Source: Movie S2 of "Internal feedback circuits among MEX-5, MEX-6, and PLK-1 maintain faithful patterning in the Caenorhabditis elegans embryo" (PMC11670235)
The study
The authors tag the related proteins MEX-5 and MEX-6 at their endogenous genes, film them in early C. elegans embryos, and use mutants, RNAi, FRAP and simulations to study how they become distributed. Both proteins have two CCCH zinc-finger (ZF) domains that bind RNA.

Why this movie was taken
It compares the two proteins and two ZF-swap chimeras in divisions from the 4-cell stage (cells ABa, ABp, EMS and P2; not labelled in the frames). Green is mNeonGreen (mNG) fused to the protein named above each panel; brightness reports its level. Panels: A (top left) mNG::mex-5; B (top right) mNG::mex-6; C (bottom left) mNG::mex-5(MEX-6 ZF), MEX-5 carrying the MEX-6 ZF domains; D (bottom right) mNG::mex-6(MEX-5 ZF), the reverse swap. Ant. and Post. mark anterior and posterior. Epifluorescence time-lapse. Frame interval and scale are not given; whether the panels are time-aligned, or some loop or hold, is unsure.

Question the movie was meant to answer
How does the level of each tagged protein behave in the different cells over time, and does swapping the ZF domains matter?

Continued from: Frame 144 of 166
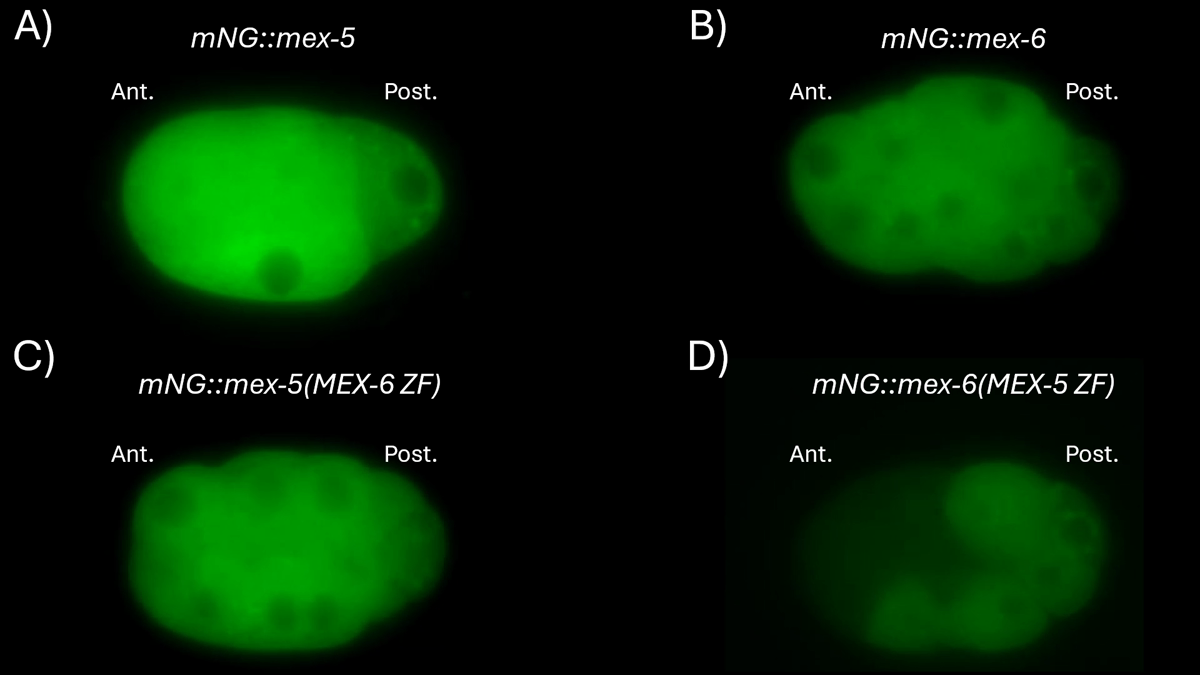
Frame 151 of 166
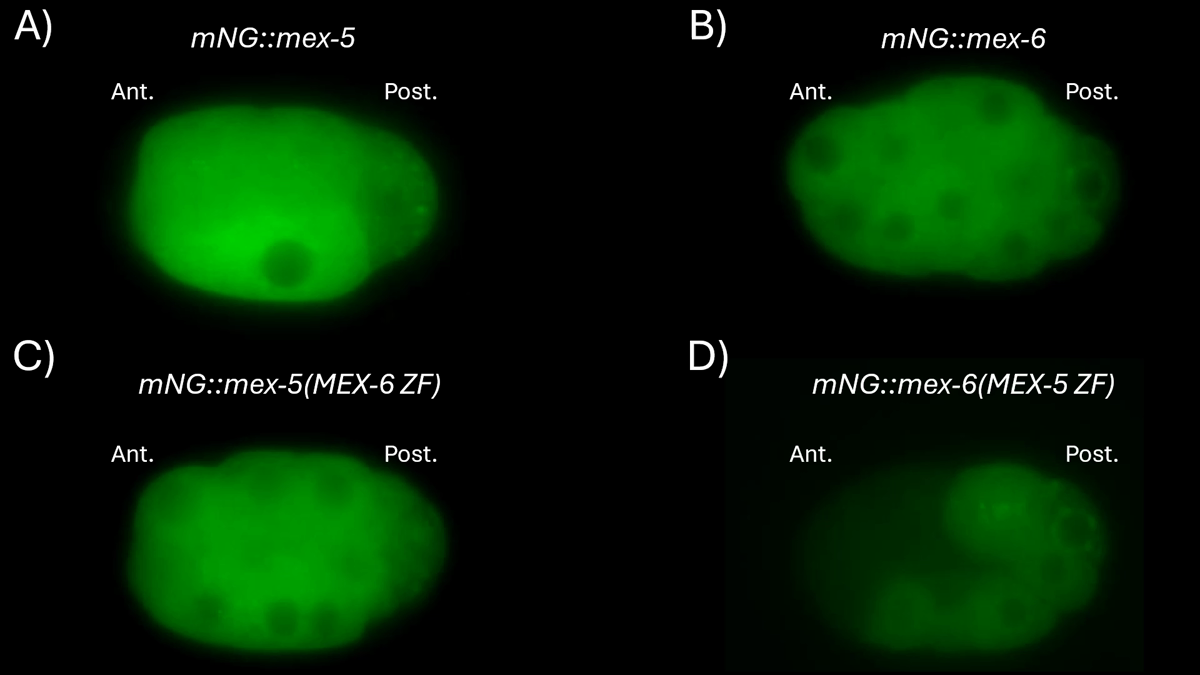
The C cell of the reciprocal chimera has entered mitosis, confirming the earlier reading. Bright foci line up where its nucleus had faded, probably spindle poles or centrosomes, so MEX-6 carrying MEX-5's fingers can still collect there. C stays bright while AB cells hold less than half its level, so entering mitosis does not itself trigger clearance; lineage matters. P granule-like puncta still ring the germline nucleus.

In the replayed MEX-5 embryo, AB cells dim further relative to EMS, whose nucleus persists. Faint foci in ABa and a flattened anterior end fit AB mitosis, though cytokinesis is not yet evident. The fading P2 nucleus is more likely a focus change than division, because P2 should divide after EMS.

In mex-5(MEX-6 ZF), the anterior AB nucleus fades, probably before another mitosis, yet its cytoplasm keeps protein. MEX-6 nuclei become clearer as its cells proceed through interphase, also without AB-specific loss. Both continue to support a role for MEX-5's fingers in clearance.

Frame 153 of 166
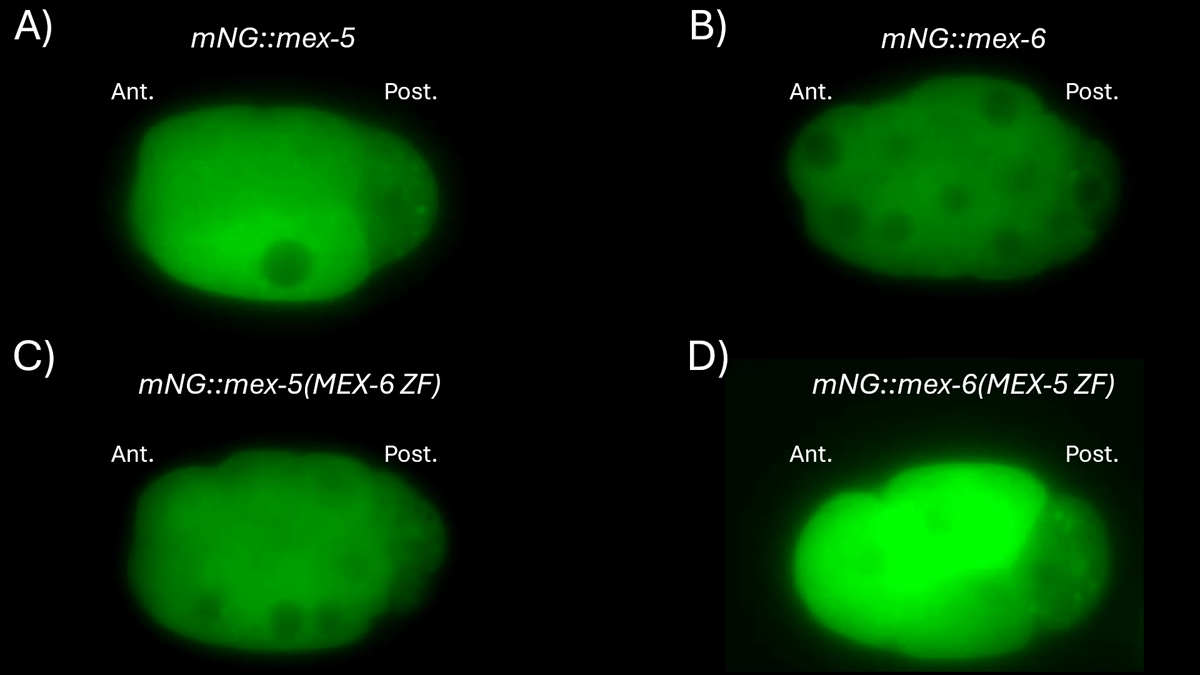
The reciprocal chimera has not refilled its AB cells: its clip has restarted at the 4-cell stage, as the MEX-5 clip did earlier. Putting its start beside its end shows a reversal. MEX-6 carrying MEX-5's fingers begins most abundant in ABa and ABp, lower in EMS and lowest in P2, with P granule-like puncta. It ends about half as abundant in the AB lineage as in EMS descendants, and lower still relative to C. The cells that inherited the most lose the most, so unequal inheritance cannot explain the final pattern; AB-specific turnover, plausibly through ZIF-1, can. In other work MEX-5 promotes ZIF-1 translation in anterior blastomeres (PMC4378847), which fits AB as the first place of loss.

The other three embryos are essentially unchanged at this restart. MEX-5 still favours EMS over AB in its replay. In mex-5(MEX-6 ZF), more AB nuclei fade, probably before mitosis, while MEX-6 nuclei remain distinct; neither embryo shows AB-specific clearance. With two clips replaying, frame number no longer gives age, but cell-cycle landmarks still do: AB divisions were equally spaced in the MEX-6 and mex-5(MEX-6 ZF) embryos, so they appear to have developed at similar rates.

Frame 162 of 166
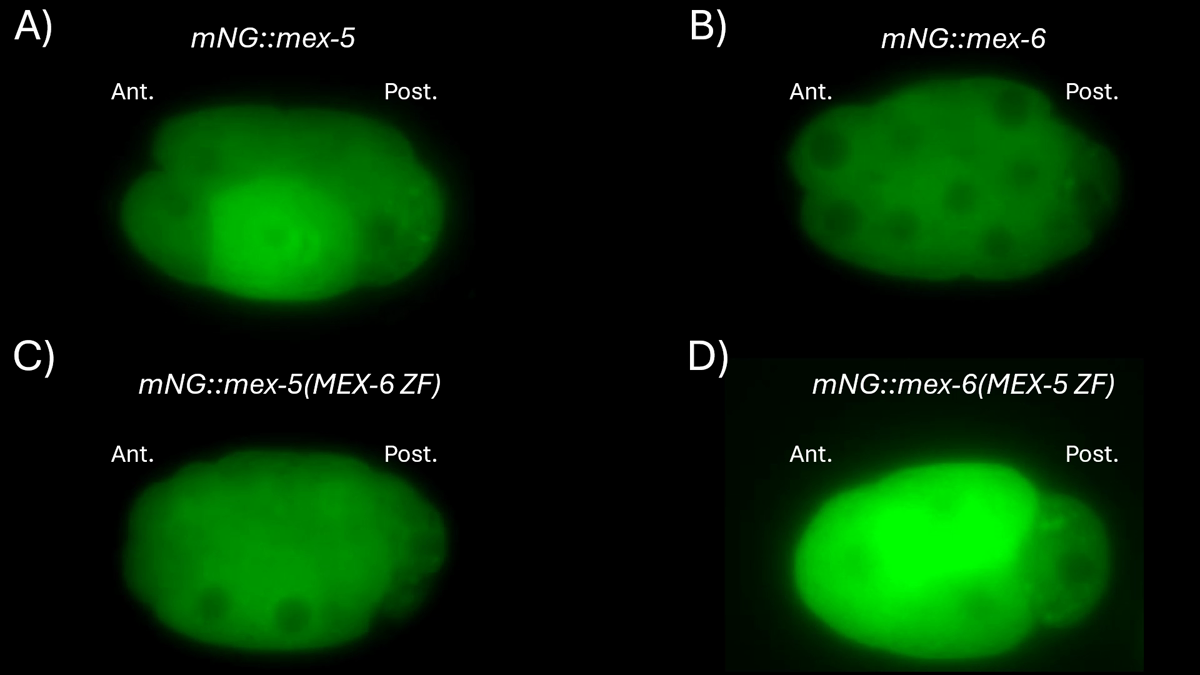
The replayed MEX-5 embryo again shows AB cells losing protein across a division while EMS keeps it. ABa and ABp divide: a deep cleft opens between anterior daughters, and faint nuclei re-form in some of them. The AB daughters dim steadily, leaving a sharp step in MEX-5 at the EMS border. EMS then loses its nucleus abruptly and shows ring-like signal near its centre, probably out-of-focus spindle poles or centrosomes. P2's nucleus becomes distinct again, supporting the earlier view that its fading was a focus change. This is the same embryo replayed, so it confirms the order of events but is not an independent repeat.

The replayed reciprocal chimera still holds protein high in ABa and ABp, consistent with its later clearance. In mex-5(MEX-6 ZF), a small, dim, puncta-bearing cell stands out at the ventral-posterior end where the germline nucleus had faded, so P3 has probably divided into D and P4. Another ventral nucleus fades, from mitotic entry or focus, while protein stays nearly even across the somatic lineages. MEX-6 nuclei persist, also without AB-specific loss.

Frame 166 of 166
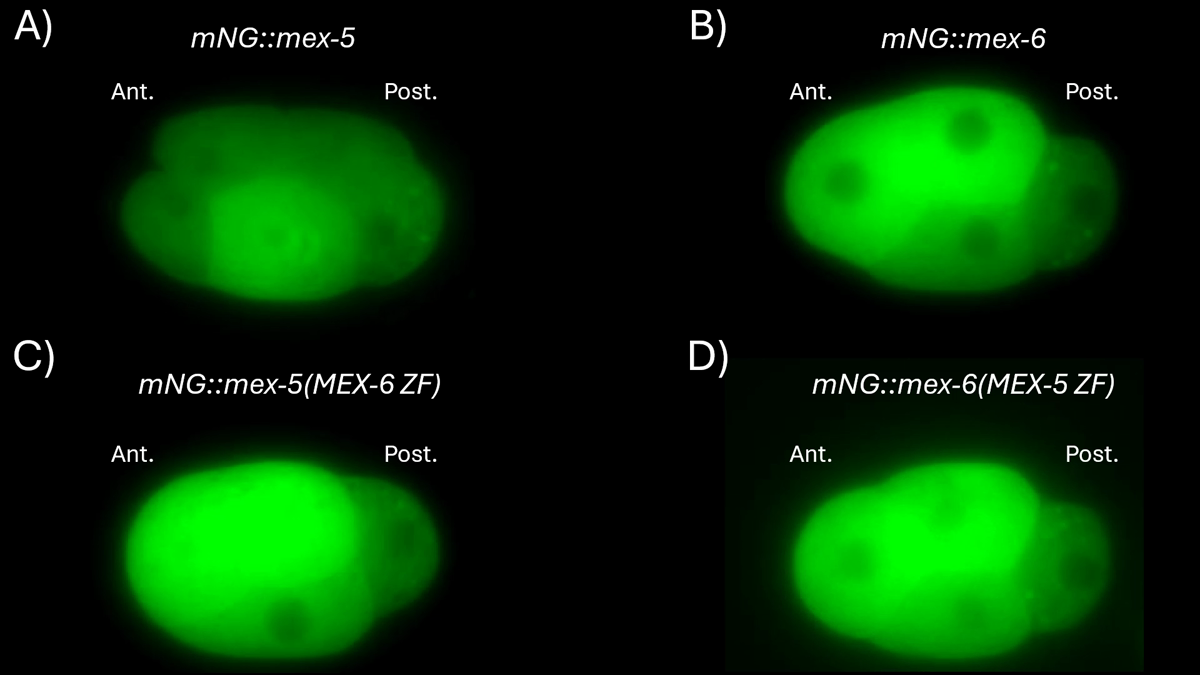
The MEX-6 and mex-5(MEX-6 ZF) embryos have not re-enriched protein: both clips have restarted at the 4-cell stage, with protein highest in ABa and ABp, lower in EMS and lowest in P2. The MEX-5 and reciprocal-chimera replays continue as before.

Start and end compare as follows. AB begins at least 1.6 times brighter than EMS in both embryos and ends only about 1.2 times brighter than EMS descendants. Most of that narrowing came around the first AB division, after which the ratio stayed near 1.1 to 1.4. A slow AB loss would have kept narrowing it, so blurred light from AB daughters spreading over EMS, and early saturation, are the likelier causes, though limited early AB loss is possible. Both embryos also dimmed smoothly at a similar rate, as bleaching would do.

Neither embryo clears AB below the EMS lineage, as both proteins carrying MEX-5's fingers do. The fingers therefore largely determine whether AB clears, while the rest of the protein probably affects when and how far. Relative to AB division, the reciprocal chimera's decline trailed MEX-5's by roughly half an AB cell cycle and then stopped at about half the MS level. ZIF-1-dependent degradation remains plausible but untested here, with one embryo per genotype.

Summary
Sister cells in the early embryo come to differ because they inherit different amounts of MEX-5/6 and later degrade it on different schedules. At the 4-cell stage (frame 1), all four fusions are abundant in ABa and ABp and low in P2. MEX-5 then falls in the AB cells before they complete division (frames 1-19, again in the replay at 144-151). By frame 58 their daughters are dimmer than P2, while MS and E keep substantial protein. AB holds about a quarter of the MS level by frame 79 and under a tenth by frame 101. MEX-6 and mex-5(MEX-6 ZF) instead stay high in AB cells through successive divisions, remaining slightly above the EMS lineage to the end. In MEX-6 carrying MEX-5's fingers, AB first loses its excess over EMS (to about frame 66), then falls below it (frames 79-114) and levels off at about half the MS level (to frame 151). Inherited amount and division alone do not explain these patterns. Lineage-specific turnover does, plausibly through ZIF-1, which this movie does not test. The clips restart at frame 123 (MEX-5), 153 (reciprocal chimera) and 166 (the other two), so later brightening is replay, not resynthesis.

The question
The movie answers this partly: clearly for the pattern, less so for rates. MEX-5 is cleared from AB but persists, while dimming, in the EMS lineage, C and the germline cell; MEX-6 persists in AB. Swapping the fingers matters: MEX-6's fingers preserve MEX-5 in AB, and MEX-5's fingers make MEX-6 fall there, but later and less completely. Frames 1, 58 and 121 show the contrast, and frame 151 the chimera's final state. Measured from AB division, the chimera trails MEX-5 by roughly half an AB cell cycle. The fingers therefore largely determine whether AB clears, while the rest of the protein probably influences when and how far. One embryo per genotype, different starting stages, saturated AB signal early on, bleaching and out-of-focus light prevent exact rate comparisons.

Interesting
1. EMS nearly matches AB for MEX-5 at the start, but is clearly dimmer than AB for MEX-6 and both chimeras (frame 1). Starting stage does not explain this: MEX-6 and the reciprocal chimera still show the contrast at the same time before AB division. Either MEX-5 is partitioned differently, or AB turnover has already begun. The difference is clear here, its cause uncertain. Unsaturated imaging from the 2-cell stage, with and without *zif-1* RNAi, would separate these.

2. AB loses MEX-5 or MEX-6(MEX-5 ZF) while MS, E and C keep it (frames 79, 121, 151), even as C enters mitosis. Clearance may depend on lineage-specific activation of the degradation machinery: in other work MEX-5 promotes ZIF-1 translation in anterior blastomeres, outweighing repression by POS-1 (PMC4378847). I am confident of the order, not the mechanism. A minimal zinc-finger degradation reporter and a *zif-1* translation reporter could be followed in each lineage.

3. Bright foci accompany EMS division (around frame 58) and C mitosis in the reciprocal chimera (frame 151). They are probably centrosomes, perhaps recruiting the fusions through PLK-1, which binds MEX-5/6 (PMC7859328). Confidence is moderate. Co-imaging a centrosome marker and mutating the PLK-1-binding site would test this.

